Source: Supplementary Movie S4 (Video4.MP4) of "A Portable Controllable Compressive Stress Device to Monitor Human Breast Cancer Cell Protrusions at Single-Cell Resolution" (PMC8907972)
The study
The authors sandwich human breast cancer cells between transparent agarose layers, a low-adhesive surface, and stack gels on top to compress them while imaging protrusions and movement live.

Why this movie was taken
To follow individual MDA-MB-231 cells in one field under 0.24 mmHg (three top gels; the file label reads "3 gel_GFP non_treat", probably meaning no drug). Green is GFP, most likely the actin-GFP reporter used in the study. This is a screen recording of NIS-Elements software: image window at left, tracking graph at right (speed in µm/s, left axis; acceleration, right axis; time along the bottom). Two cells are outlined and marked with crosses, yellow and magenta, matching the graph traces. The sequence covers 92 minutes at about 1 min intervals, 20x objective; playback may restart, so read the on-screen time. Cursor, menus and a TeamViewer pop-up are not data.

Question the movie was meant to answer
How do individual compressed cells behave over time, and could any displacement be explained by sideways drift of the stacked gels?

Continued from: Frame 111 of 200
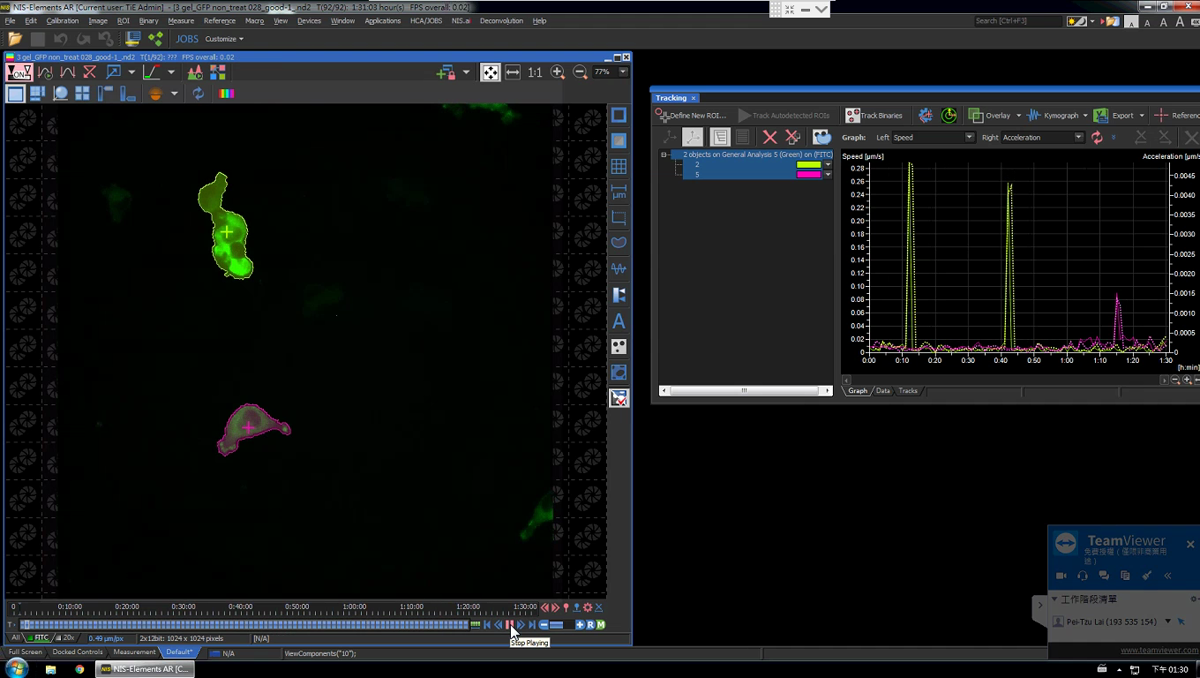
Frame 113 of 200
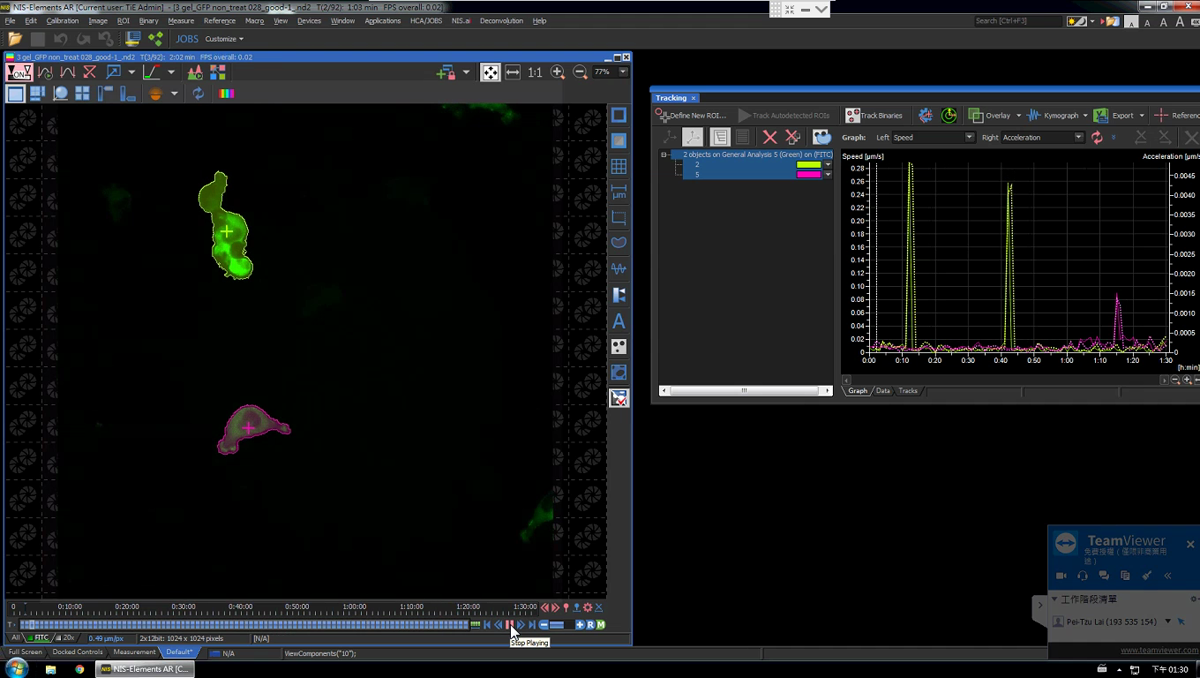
The tracked cells stay in place over the first minute or two of the replay, which shows the same recording again and so is not independent evidence. The magenta cell holds both its processes, and its nucleus stays put. Nothing in this quiet start shows which end will lead, because both feet carry bright actin.

Within its broader foot, the actin rim again breaks into two bright patches around a darker gap, while the bright spot in the thinner tip loses about a third of its intensity against roughly an eighth for the body. Because both changes return at the same time point, and the study's Movie S1 shows the same foot splitting its rim, they belong to the cell and not to a playback glitch. They fit actin turnover at two small lamellipodia-like feet. The bright cell, its dim neighbour and the edge cell show no shared displacement, so gel drift is not visible on this timescale.

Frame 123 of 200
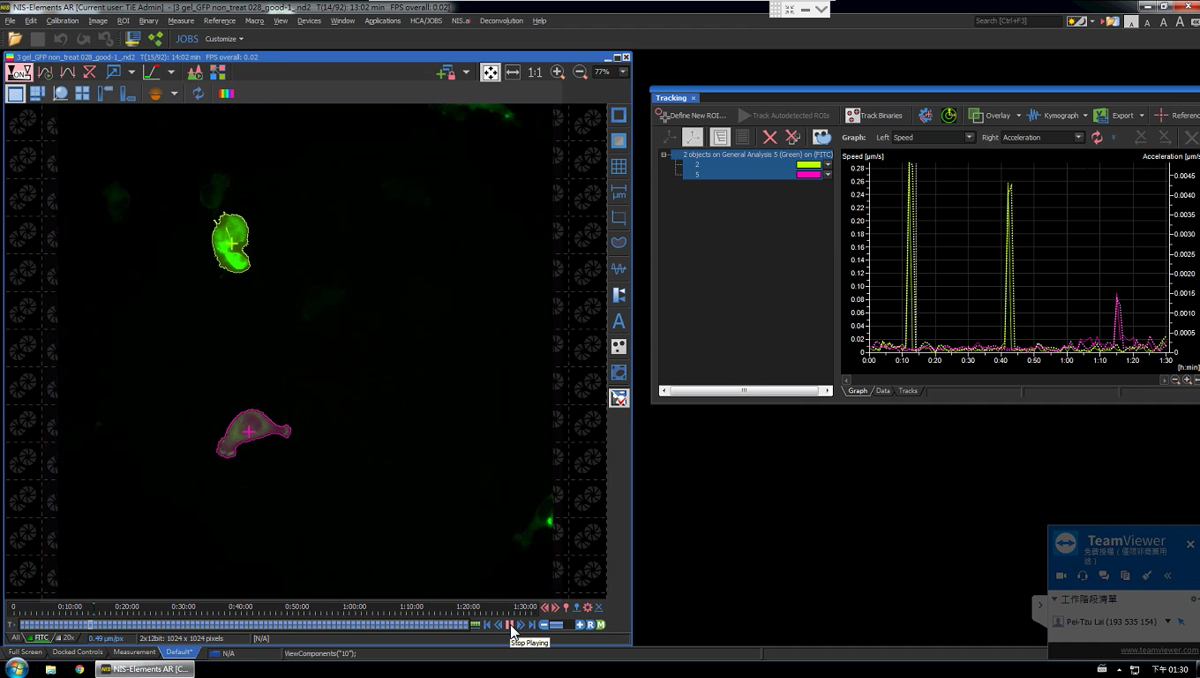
The bright cell contracts again in this replay (about 2 to 14 min), and the same early interval now shows where the shortening occurs. The end away from the dim lobe draws in by roughly 5–6 µm, while the side facing the lobe barely moves, so this is probably asymmetric actomyosin contraction. Small irregularities on the flank give way to a smoother, deeper notch, and the GFP joins into a curved band around it, as internal rearrangement or thickening would produce. The body is already shortening before the outline drops the still-present lobe in the last few minutes, so the real contraction precedes the false speed spike.

The magenta cell's body and nucleus slide about 4 µm away from the bright cell while both tips stay within a micrometre or two of where they began. The arched cell is therefore flattening toward the line between its two feet, as tension between two holding ends would produce; a shift of the gel would have carried the tips along. The bright cell's end retracts the opposite way and the lobe stays put. The edge cell's foot creeps several micrometres into the field as a bright patch forms late beside its nucleus, so it too is protruding rather than withdrawing.

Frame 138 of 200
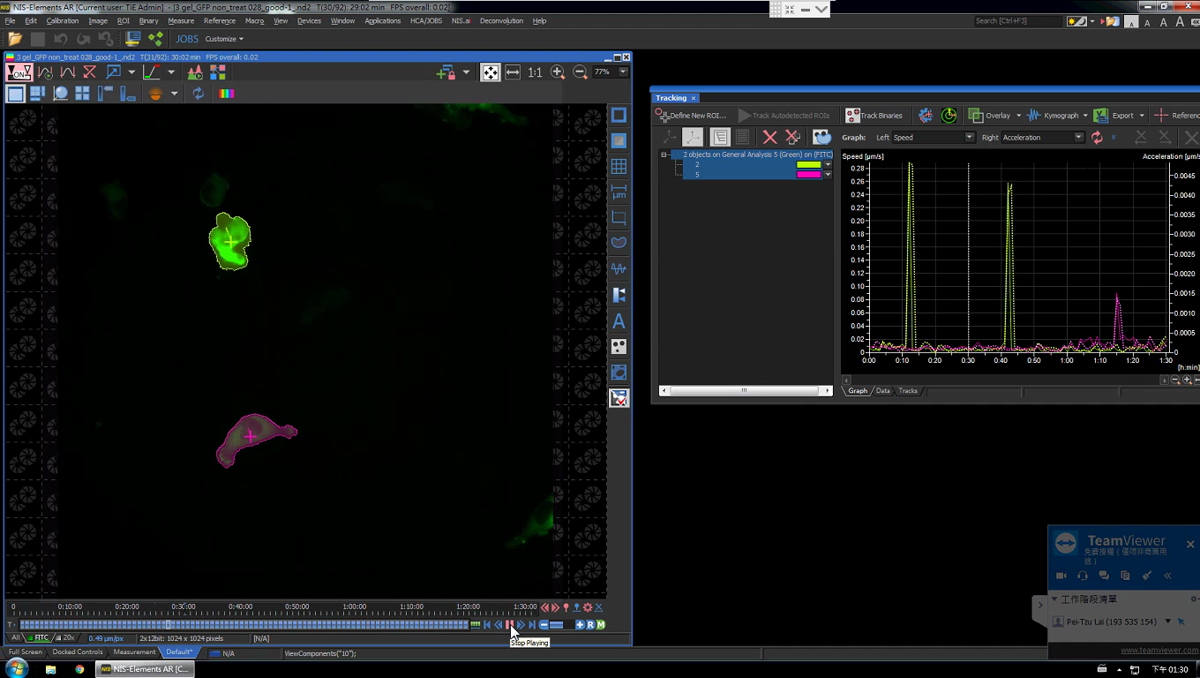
The magenta cell elongates and creeps at the same time over this replayed stretch (about 14 to 30 min). Its thin tip extends gradually outward by about 7 µm and its broad end by about 9 µm, the latter alternating between a blunt foot and a taper. This fits actin-driven protrusion at both ends with unstable grip. Its centre meanwhile moves roughly 5 µm away from the bright cell, across the long axis, continuing its earlier small shift, so slow travel begins before either end leads.

The bright cell's main body stays within a few micrometres of its position, so uniform gel drift remains unlikely. Its dim knob is first outlined as a curled rim, then as a filled shape within minutes. Segmentation may therefore have captured the brighter edge of an existing faint structure, perhaps cortical actin, which weakens the case for new protrusion. The edge cell's bright patch fades gradually while its foot extends about 7 µm farther into the field and then holds.

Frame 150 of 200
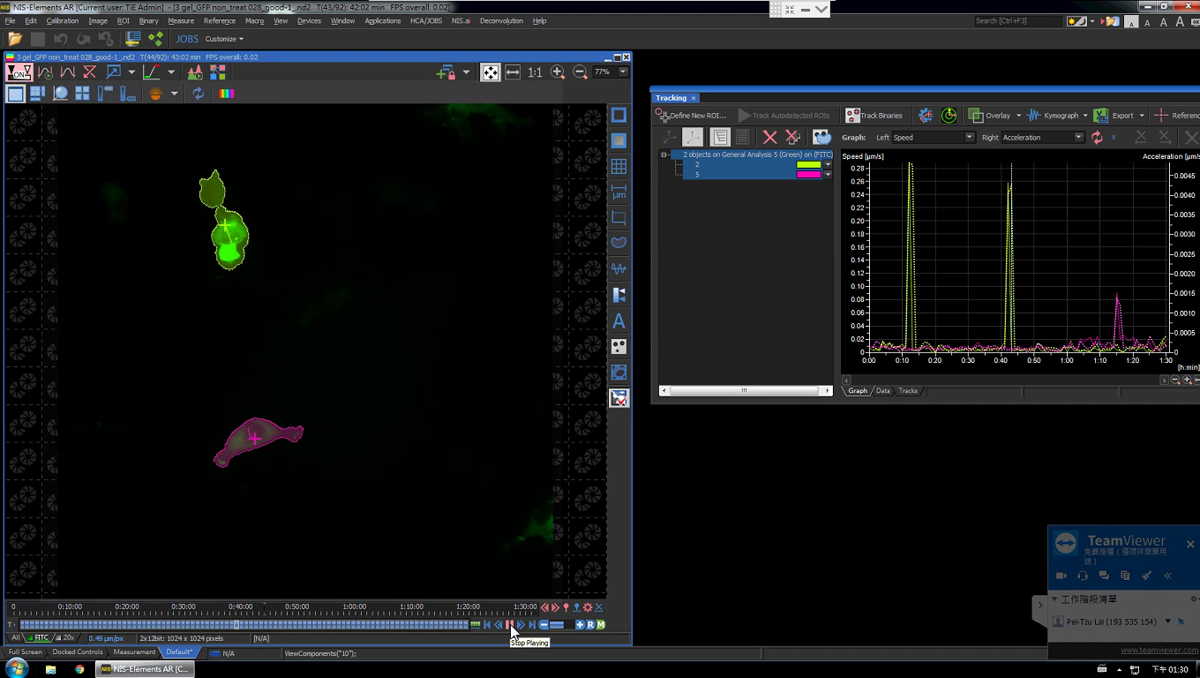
The bright cell redistributes its GFP before the outlines join. Between about 29 and 36 min (replayed), the curved band around its notch shortens into a compact, saturated block at the end away from the dim lobe, and the flank smooths out while the cell's overall position hardly changes. Local actomyosin contraction or thickening could do this; saturation hides which. The dim knob edges only about 4 µm toward the lobe. The outline then recaptures the lobe within the last two minutes, moving the centre mark roughly 15 µm. The second speed spike is therefore mainly segmentation, as I inferred. Before recapture, the lobe stays in place as a faint rim around a darker interior, possibly a nucleus, which favours a separate low-expressing cell.

The magenta cell's thin tip creeps out about 6 µm and its centre follows by about 4 µm, while the broad end holds or extends slightly. Probably the cell is still protruding without releasing its rear. Its neighbours do not share this shift, arguing against uniform gel drift.

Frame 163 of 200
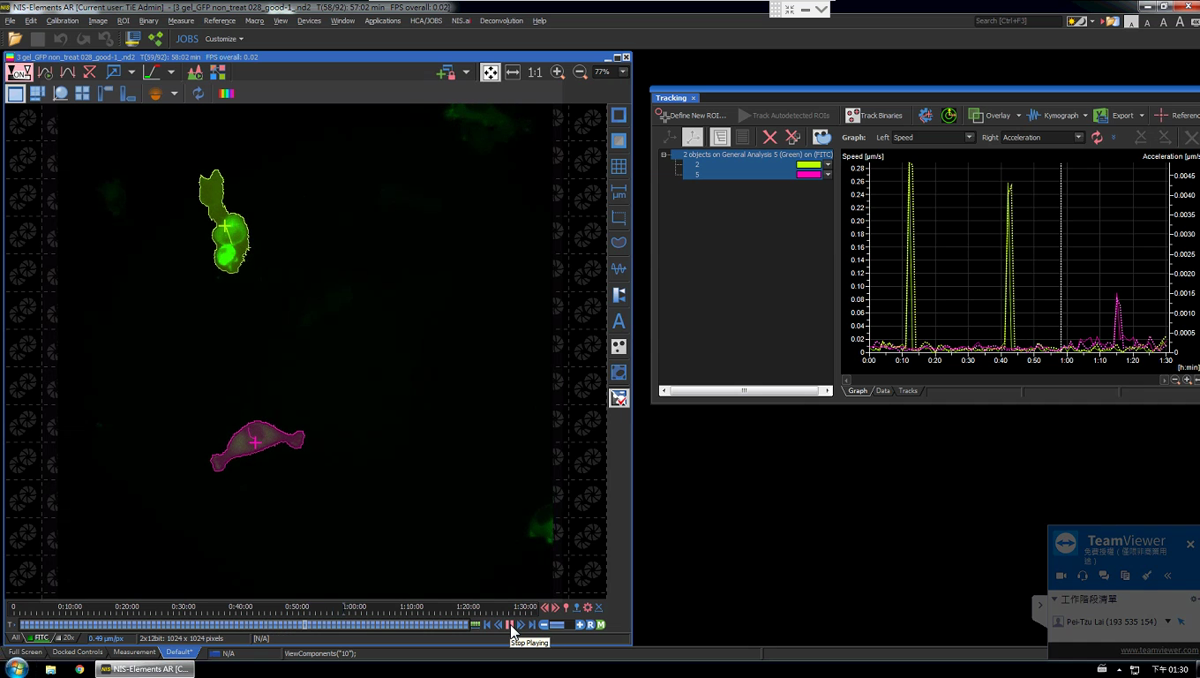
The dim lobe and the bright cell broaden their junction early in this replayed stretch (about 43 to 58 min). The narrow bridge fills out within roughly seven minutes and then holds, while the lobe's far tip stays put. This fits a dim cell spreading along its neighbour, and the steep brightness step at the junction persists. The bright cell's GFP block becomes more oval, separated from the ringed compartment above it. Its free end edges about 3 µm outward, so part of the cell expands while its contents rearrange, making simple whole-cell contraction less likely.

The magenta cell creeps about 4 µm farther from the bright cell, across its long axis and with both processes still extended, so neither end has yielded. The cell at the top edge spreads about 15 µm into the field, some two thirds of it before 50 min. The right-edge cell loses its thinned process and, in the last couple of minutes, pulls its margin about 10 µm outward. The magenta and top-edge cells thus shift partly the same way, but by unequal amounts, while the lobe and a speck of debris beside the magenta cell stay fixed. Small or local gel slip remains possible but cannot explain the whole pattern.

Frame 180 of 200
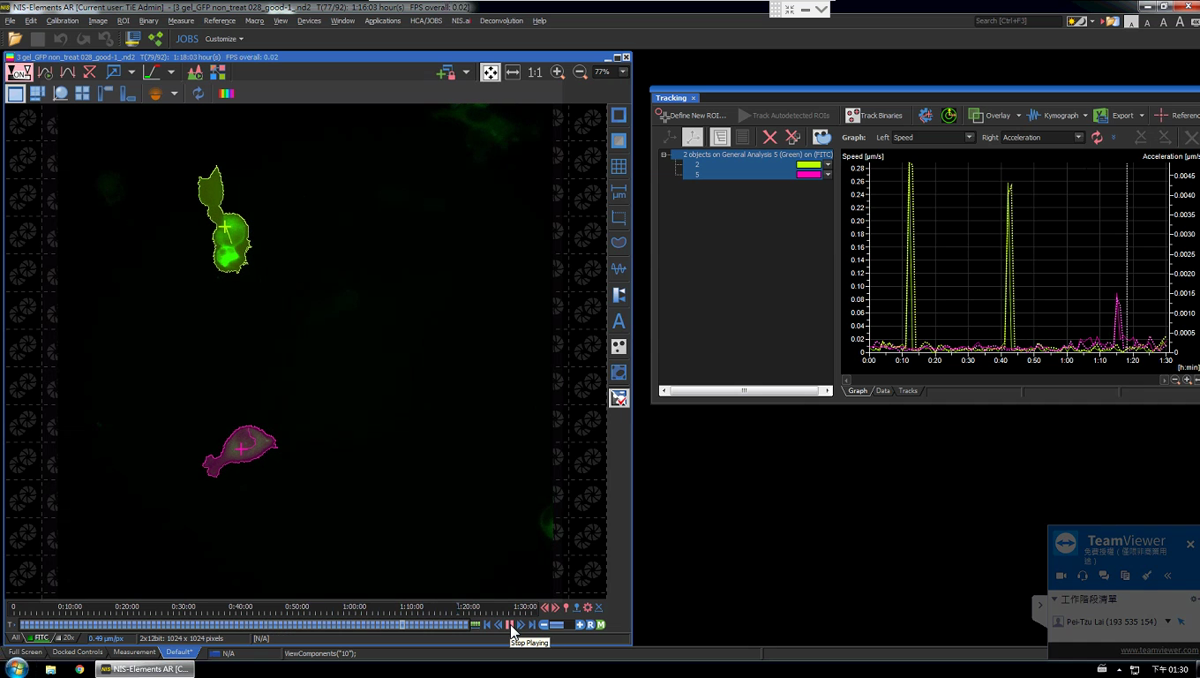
The magenta cell releases its rear in stages. Until about 67 min of this replayed stretch (58 to 78 min), both ends hold while the body drifts another 4–5 µm sideways, away from the bright cell. The knobbed tip then thins to a point and draws in by about 6 µm, while the body turns and creeps roughly as far toward the other end. Only in the last few minutes does the remaining 20 µm of that process disappear, within about two minutes, as the opposite foot forks and advances about 4 µm. Because the body moves before the process is lost, real travel precedes the magenta speed peak, even though the peak itself is mostly shape change. Weakening rear grip under actomyosin tension probably ends in rapid recoil, like the abrupt tail retractions described in fibroblasts (PMC10881163), although an undetected dim strand could remain.

The dim lobe's neck narrows gradually as its two-pronged far end becomes one point, and the bright cell's GFP spot turns irregular, both without translocation. The right-edge cell withdraws outward, away from the magenta cell's direction of travel, and a faint cell beyond the dim lobe moves about 9 µm away from both tracked cells. Uniform gel drift cannot produce these together.

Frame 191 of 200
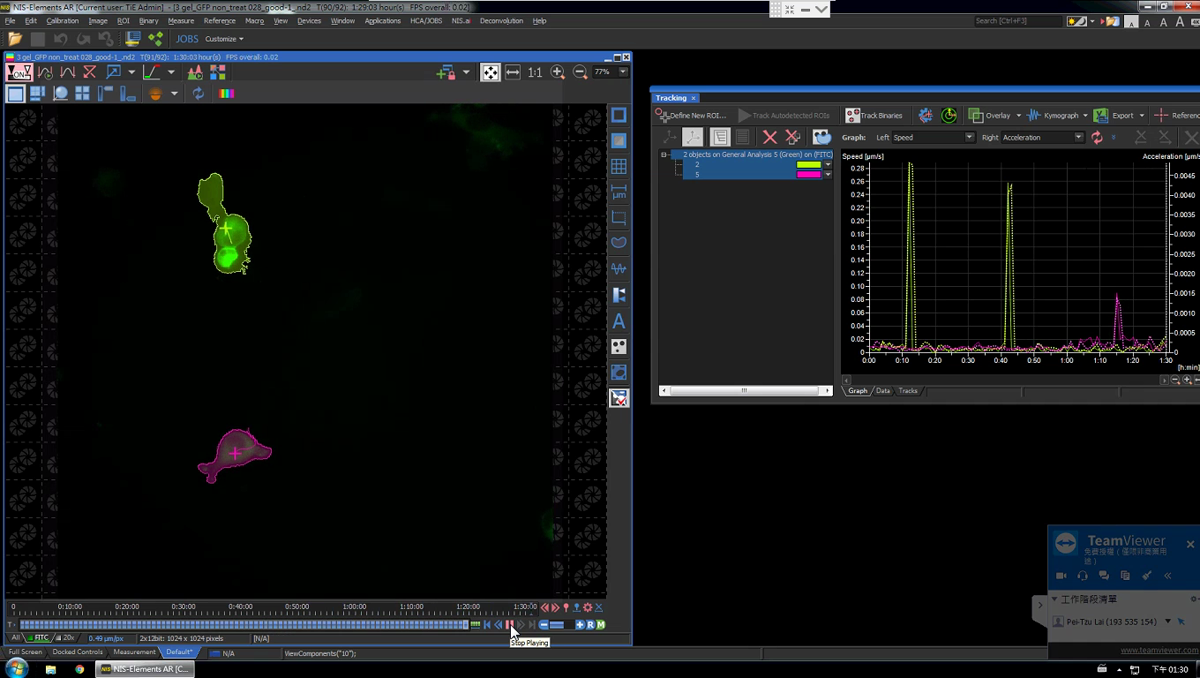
The magenta cell advances in a burst and then stalls over this replayed stretch (78 to 90 min). Its body and nucleus move about 10 µm toward the forked foot, mostly in the first six or seven minutes, while that foot pushes outward by about 5 µm and its toes keep reshaping. The trailing corner draws in about 10 µm, as actomyosin contraction behind actin-driven protrusion would produce.

Near 87–88 min a blunt lobe appears at that corner and lengthens by about 4 µm over a few minutes. GFP at the corner roughly doubles as it forms, so cytoplasm really moves into it; segmentation has not merely recaptured a faint remnant. This is slower than a typical bleb's expansion, so renewed actin-driven protrusion seems likelier. The new rear outline also pulls the centre mark backward, but the nucleus has stopped too, so the stall is real.

The dim lobe holds its pointed tip until about 82 min, then retracts and rounds it. The bright cell's ragged flank comes and goes, favouring threshold flicker over real protrusions. Its body stays fixed, so uniform gel drift cannot explain the magenta cell's advance.

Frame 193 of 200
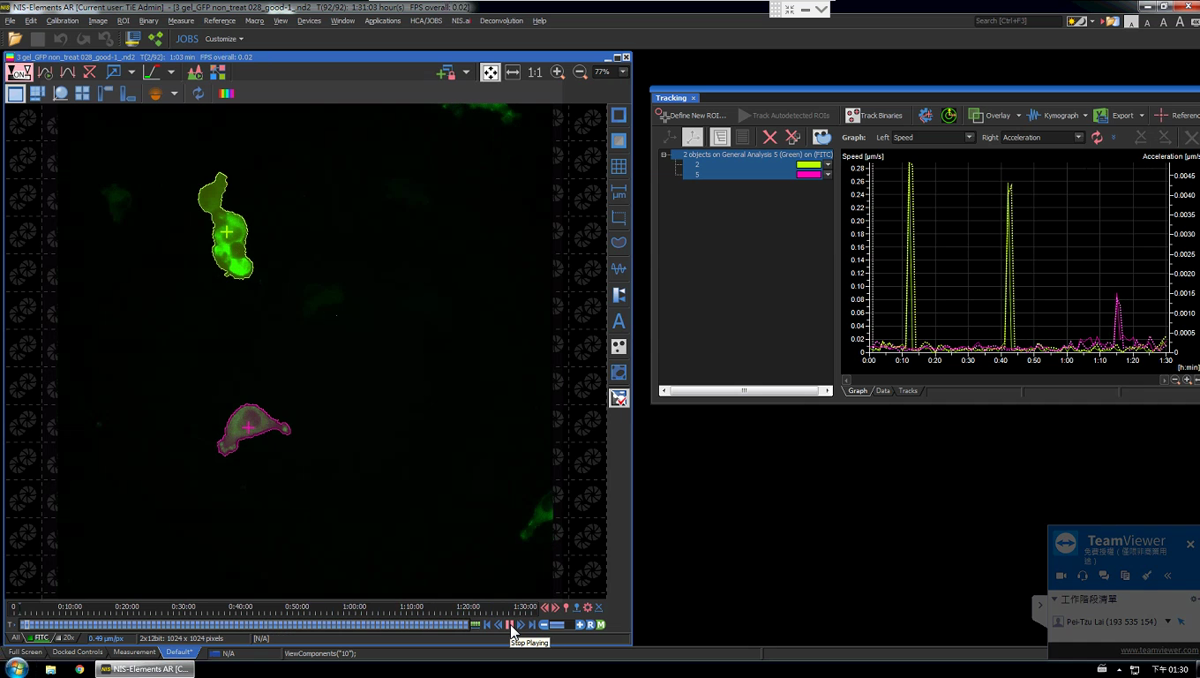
The apparent reversal is not biology: the recording has looped again, from about 90 min back to the first minute, so no cell snapped back. The comparison again shows the magenta cell's body ending about 28 µm away, displaced both sideways from the bright cell and toward its forked foot, while the bright cell and dim lobe stay within a few micrometres of where they began. Uniform gel drift therefore cannot explain that displacement.

The early magenta cell carries much brighter GFP in both tips, up to about 1.5–2 times the body, whereas the late cell's feet are no brighter than its body. General dimming accounts for part of this: the body and the faint untracked cells also lose roughly a third to a half of their signal, probably from bleaching or focus. But the tips lose more than the body does, and the study's Movie S1 of the same cell shows the same relative decline over the first hour, so actin is probably less concentrated in the feet by the end. The bright cell reorganises too, from several dark regions bordered by irregular bright patches to two rounded compartments, probably through cortical contraction without travel.

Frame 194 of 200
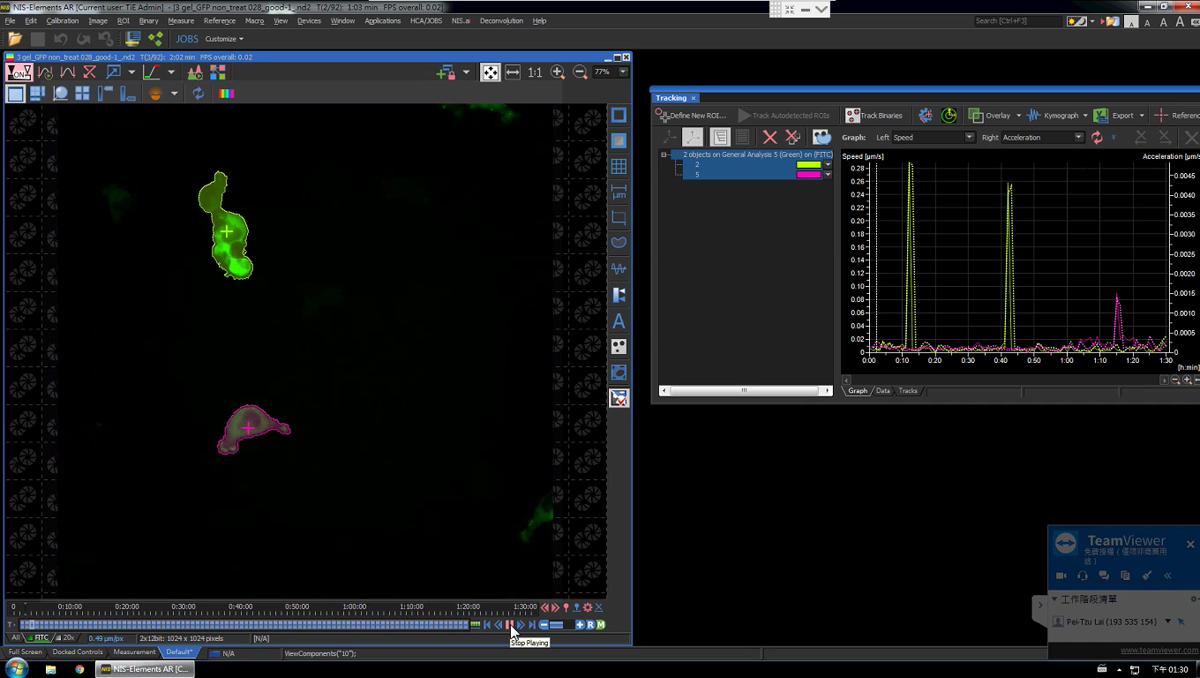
The tracked cells hold still over this short step (to about 2 min on the replayed clock). The magenta cell keeps both processes and its body in place, as expected at roughly 0.005 µm/s, when a minute's travel would be about 0.3 µm, less than one pixel. The bright cell, its dim neighbour and the edge cell also stay put, so there is no visible gel drift.

The magenta cell dims by about a seventh and the untracked faint cells fade at the same moment, a shared change that points to bleaching, focus or compression. The bright spot in its thin tip loses more, about a third, while the broader foot keeps its bright actin. That local difference cannot come from field-wide dimming alone and fits actin disassembling or spreading within the thin tip. The bright cell's outline becomes slightly indented beside a dark region, on the flank where the notch later deepens. This might be the start of that contraction, but it is no larger than threshold flicker.

